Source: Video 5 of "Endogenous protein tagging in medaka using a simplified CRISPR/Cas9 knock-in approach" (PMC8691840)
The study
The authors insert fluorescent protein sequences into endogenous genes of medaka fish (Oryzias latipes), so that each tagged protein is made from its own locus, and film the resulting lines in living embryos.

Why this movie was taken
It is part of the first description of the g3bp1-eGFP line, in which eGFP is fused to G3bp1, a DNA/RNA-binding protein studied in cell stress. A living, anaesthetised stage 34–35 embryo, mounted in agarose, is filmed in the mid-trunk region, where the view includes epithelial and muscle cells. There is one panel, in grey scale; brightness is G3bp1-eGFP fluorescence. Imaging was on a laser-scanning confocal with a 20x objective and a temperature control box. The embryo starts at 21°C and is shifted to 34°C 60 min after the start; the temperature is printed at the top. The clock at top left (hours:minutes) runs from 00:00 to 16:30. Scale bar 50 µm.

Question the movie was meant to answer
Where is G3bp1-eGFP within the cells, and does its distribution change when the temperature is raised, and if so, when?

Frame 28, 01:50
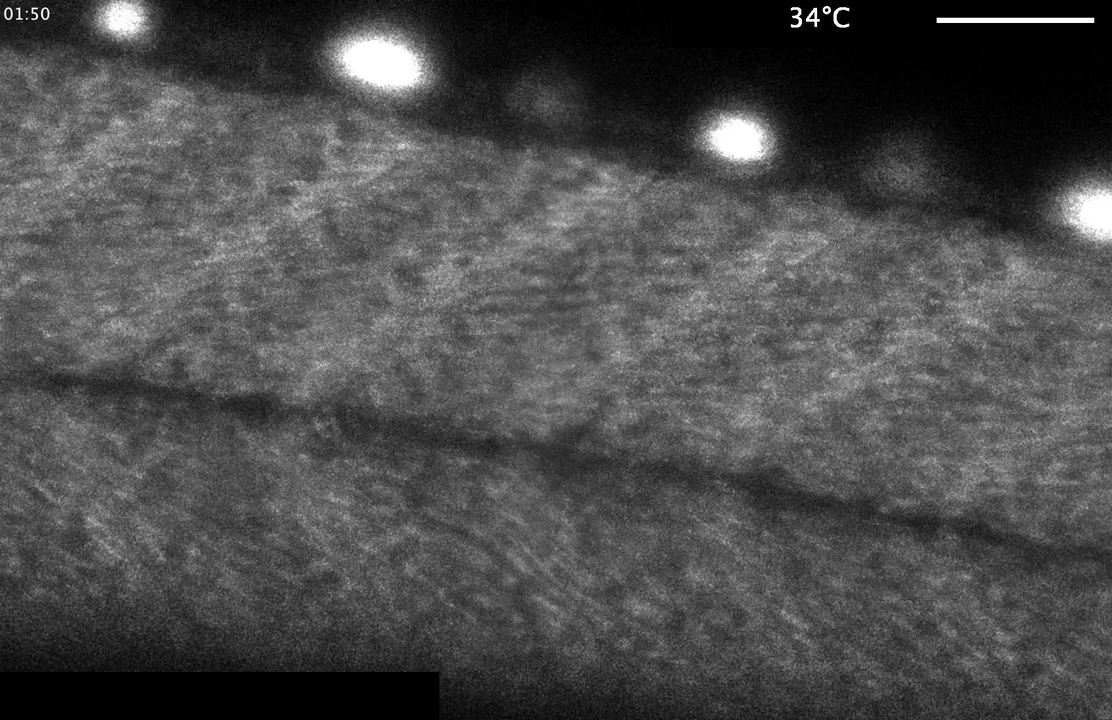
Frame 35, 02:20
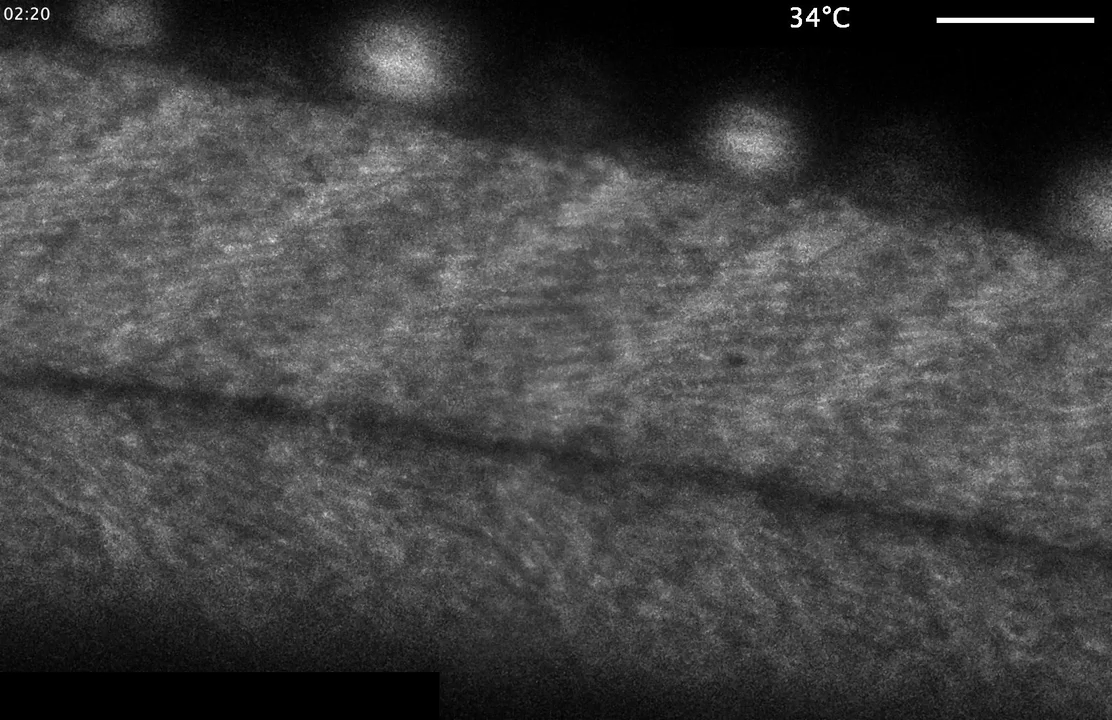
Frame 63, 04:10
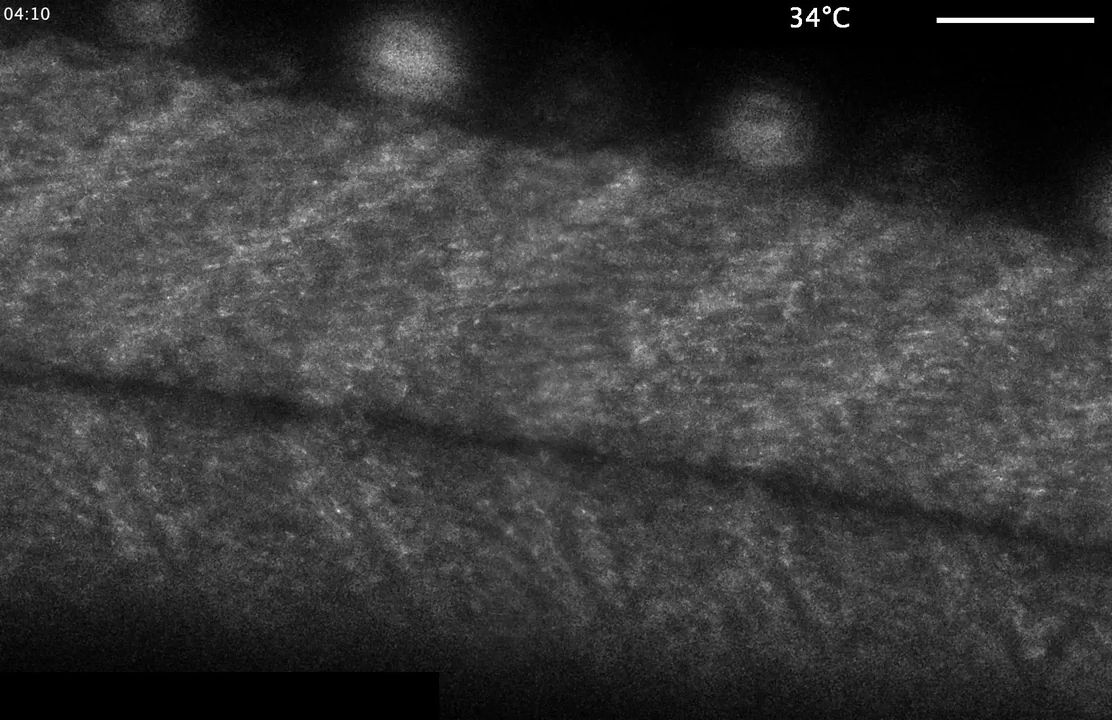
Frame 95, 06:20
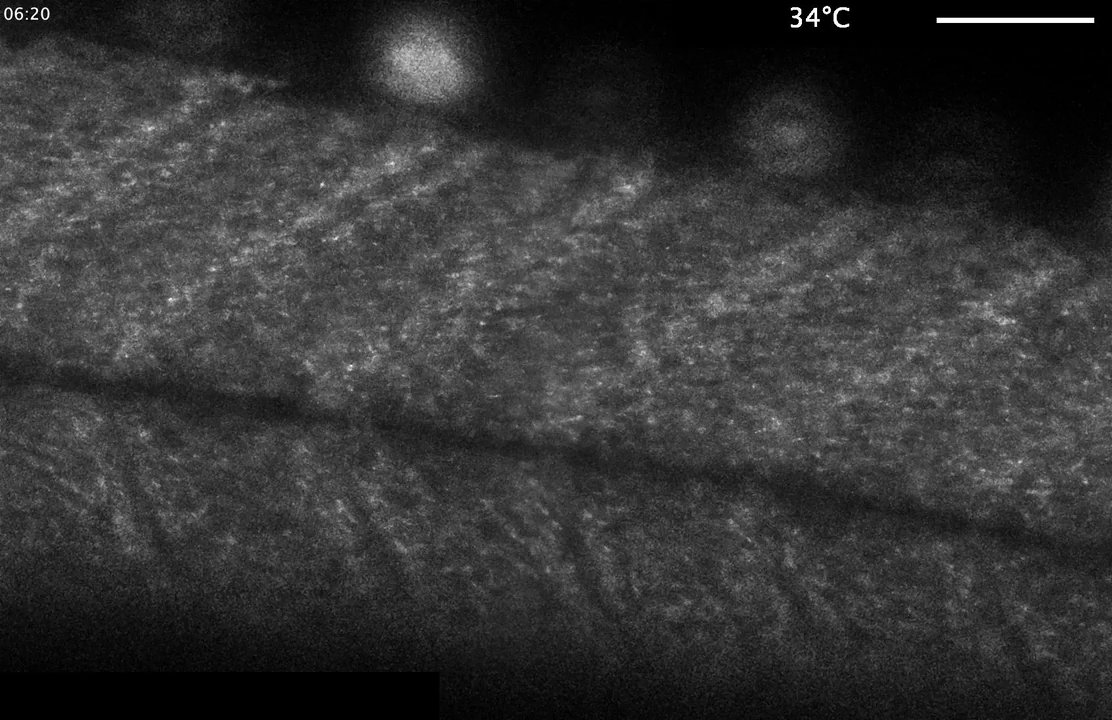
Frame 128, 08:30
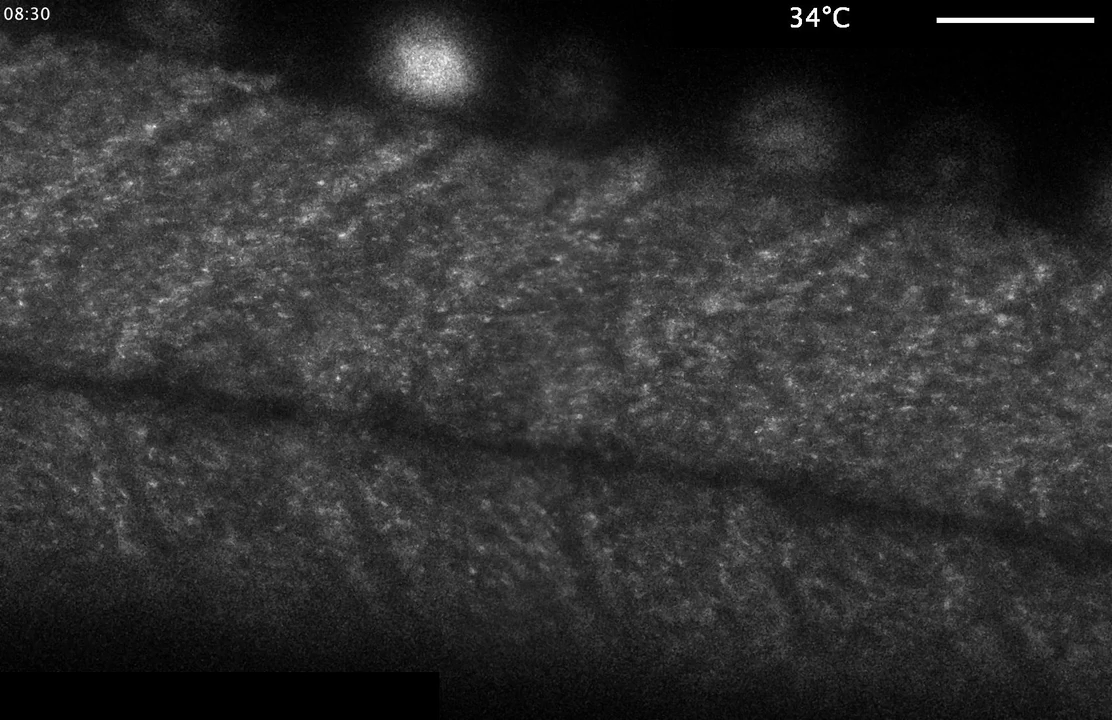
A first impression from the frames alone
Slow, graded condensation of endogenous G3bp1 at only 34°C, with a plateau but no dissolution. Frames: the G3bp1 signal is diffuse at 21°C and still smooth at 01:50. It turns grainy over hours (03:20–06:20), and the small puncta then persist to 16:30. Established: strong heat shock usually assembles stress granules within minutes to about an hour, and many cells later adapt and dissolve them. Inference: a mild temperature inside the medaka's tolerance range may hold muscle in a long, partly condensed state rather than trigger an acute switch. A delay of more than an hour, slow growth and no fusion would be unusual for classical stress granules. The marks could instead be a different RNP assembly, such as remodelled muscle RNA granules. The focal plane shifted just before onset, which weakens the first part of the time course.

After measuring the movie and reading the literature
Stress-protein specks build slowly in warmed fish muscle
In one medaka embryo whose heater was set to 34°C, a stress-granule protein that was spread evenly through the trunk gathered into specks over about six hours and, above the midline, stayed that way to the end of filming, but no unheated embryo was shown for comparison, so heat is not proven to be the cause.

What could not be tested comes first. There is one embryo, one colour, no unheated control and no cooling back. So heat as the cause, and stress granules as the identity, remain the authors' interpretation.

G3bp1 starts stress granules, clusters of stalled messenger RNA. Here the endogenous protein carries eGFP. The paper prints two endpoints, smooth at 00:00 and speckled at 16:30, and reports the change in 8 embryos. The question is the path between them.

The build-up is real. Bright fine structure, chosen in one time point and measured in the next, scores 9-11 at 21°C, 10.8 at 02:20 and about 22 by 07:20. Once the plane has settled, 27 of 32 dorsal and 10 of 16 ventral tiles rise by more than 1.3-fold; equivalent dark structure does so in 9 and 2. Dimming, noise, haze removal and sharpening do not reproduce it from early frames. About half of specks can be found again two hours later, against 17% by chance.

The plateau is only partly there. Dorsally the median tile ends where it stood at about 08:00 (7 of 32 fell, 5 rose). Ventrally 8 of 16 fell. Fading light could explain that, and so could dissolution.

The long delay is not shown. The set-point changed at 01:00, but the field moved and lost focus until about 02:10, and fitted onset falls at 01:54-02:35. The embryo may still have been warming (inference). What is left is a slow rise, half complete near 04:20.

One measurement goes against heat. Within the 21°C hour the score crept up at 2.25 per hour, about the later rate of 2.13, before dropping as the field began to move. Six points cannot settle it, but mounting, anaesthesia, light or low oxygen remain live rivals. Fusion cannot be judged at ten-minute steps.

In print, G3BP1 granules in heated fish are established. The nearest paper, on endogenous GFP-G3BP1 zebrafish, found granules within ten minutes at 42°C but none in midbrain or retina after six hours at 35°C. Zebrafish trunk cells change their granules over two hours at 37°C, and mild heat gives lasting Hsp90 granules in yeast. What is left as new is an unplotted hours-long course in one medaka trunk.

Verdict: a modest extension of a reported effect, worth repeating with a mounted 21°C control and focus lock.

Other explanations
1. Slow stress from mounting, tricaine, repeated 488 nm light or low oxygen. For: gradual course over hours; upward drift already at 21°C; hypoxia-induced granules reported in live fly embryonic muscle (title in a reference list only). Against: authors attribute it to heat in 8 embryos, but no mounted 21°C control is described. Main cause: 0.3.
2. Focus or depth change. For: plane moved 01:00-02:10; 11 of 32 dorsal and 7 of 16 ventral tiles already >1.3x the 21°C level at settling; slow residual drift. Against: coarse pattern correlates 0.69 across the move (00:00 vs 02:20) with whole-field score only 9.4 to 10.8; from 02:20 to 05:00 it correlates 0.78 while 27 of 32 tiles go on to rise; large-blob width steady at 66-73 px after 02:00; sharpening 21°C frames gives only 10.5. Main cause: 0.07.
3. Bleaching, noise or scaling. Dimmed and noised 21°C frames give 4.6, haze-subtracted 9.4, vs 21-22 observed; dark tail stays 5.9-8.9. It can distort relative scores and the late trend, including the ventral fall. Main cause of the rise: 0.03.
4. Another G3bp1 assembly, eGFP in lysosomes, or new autofluorescent bodies: nothing in one channel excludes these. 0.2, overlapping 1.
5. Normal development from stage 34 to 35. Video 6 covers 16 h of muscle with another protein, so is no control. 0.05.

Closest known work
NEAREST: PMC6826007 (opened), endogenous GFP-G3BP1 zebrafish. At 42°C granules within 8-10 min; at 35°C for 6 h (1 dpf) none in midbrain or retina. Same: endogenous G3BP1, heated live fish. Differs: species, tissue, age, temperature step. Left as new: an hours-long course at mild heat in a medaka trunk, in 1 embryo.
PMC8691840 (source, opened): same movie, endpoints only.
PMC5087673 (opened): zebrafish at 37°C for 30 min to 2 h; P54/TIAL-1 granules, mostly viewed in trunk muscle or skin; the balance of granule sizes shifts with exposure. Differs: other markers, 2 h at most.
PMC6588705 (opened): zebrafish PAC2 cells form YB-1/G3BP1 granules at 45°C, YB-1 aggregates not at 37-42°C; shrinking within 15 min of return to 26°C.
PMC8140757 (opened): fission yeast Hsp90 granules vanish within 60 min at 45°C but persist and grow at 37°C, starting within 5 min in both.
PMC13562581 (opened): medaka heat tolerance with an incubator raised to 55°C; does not say whether 34°C stresses an embryo.
No measured hours-long G3bp1 course in fish muscle was found (PMC only).

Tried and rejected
Single-frame contrast and spot counts rejected: they rise as brightness falls. Tile half-times from a check (170-450 min, no spatial order) were too noisy for a wave or a muscle-end origin. My first version called the plateau general on both sides; the tile count restricts it to the dorsal side. The late fall in fixed-threshold dorsal counts was not read as dissolution (brightness fell similarly, relative counts rose), but dissolution is not excluded ventrally. Injecting 150 spots into 02:20 frames raised the score from 10.8 to 13.0, so it detects added specks. The Video 9 z-stack as depth control is uninformative: changing tissue, another protein. The fall in mean brightness was not read as G3bp1 loss: defocus, bleaching and dimmer eGFP when warm are all possible.

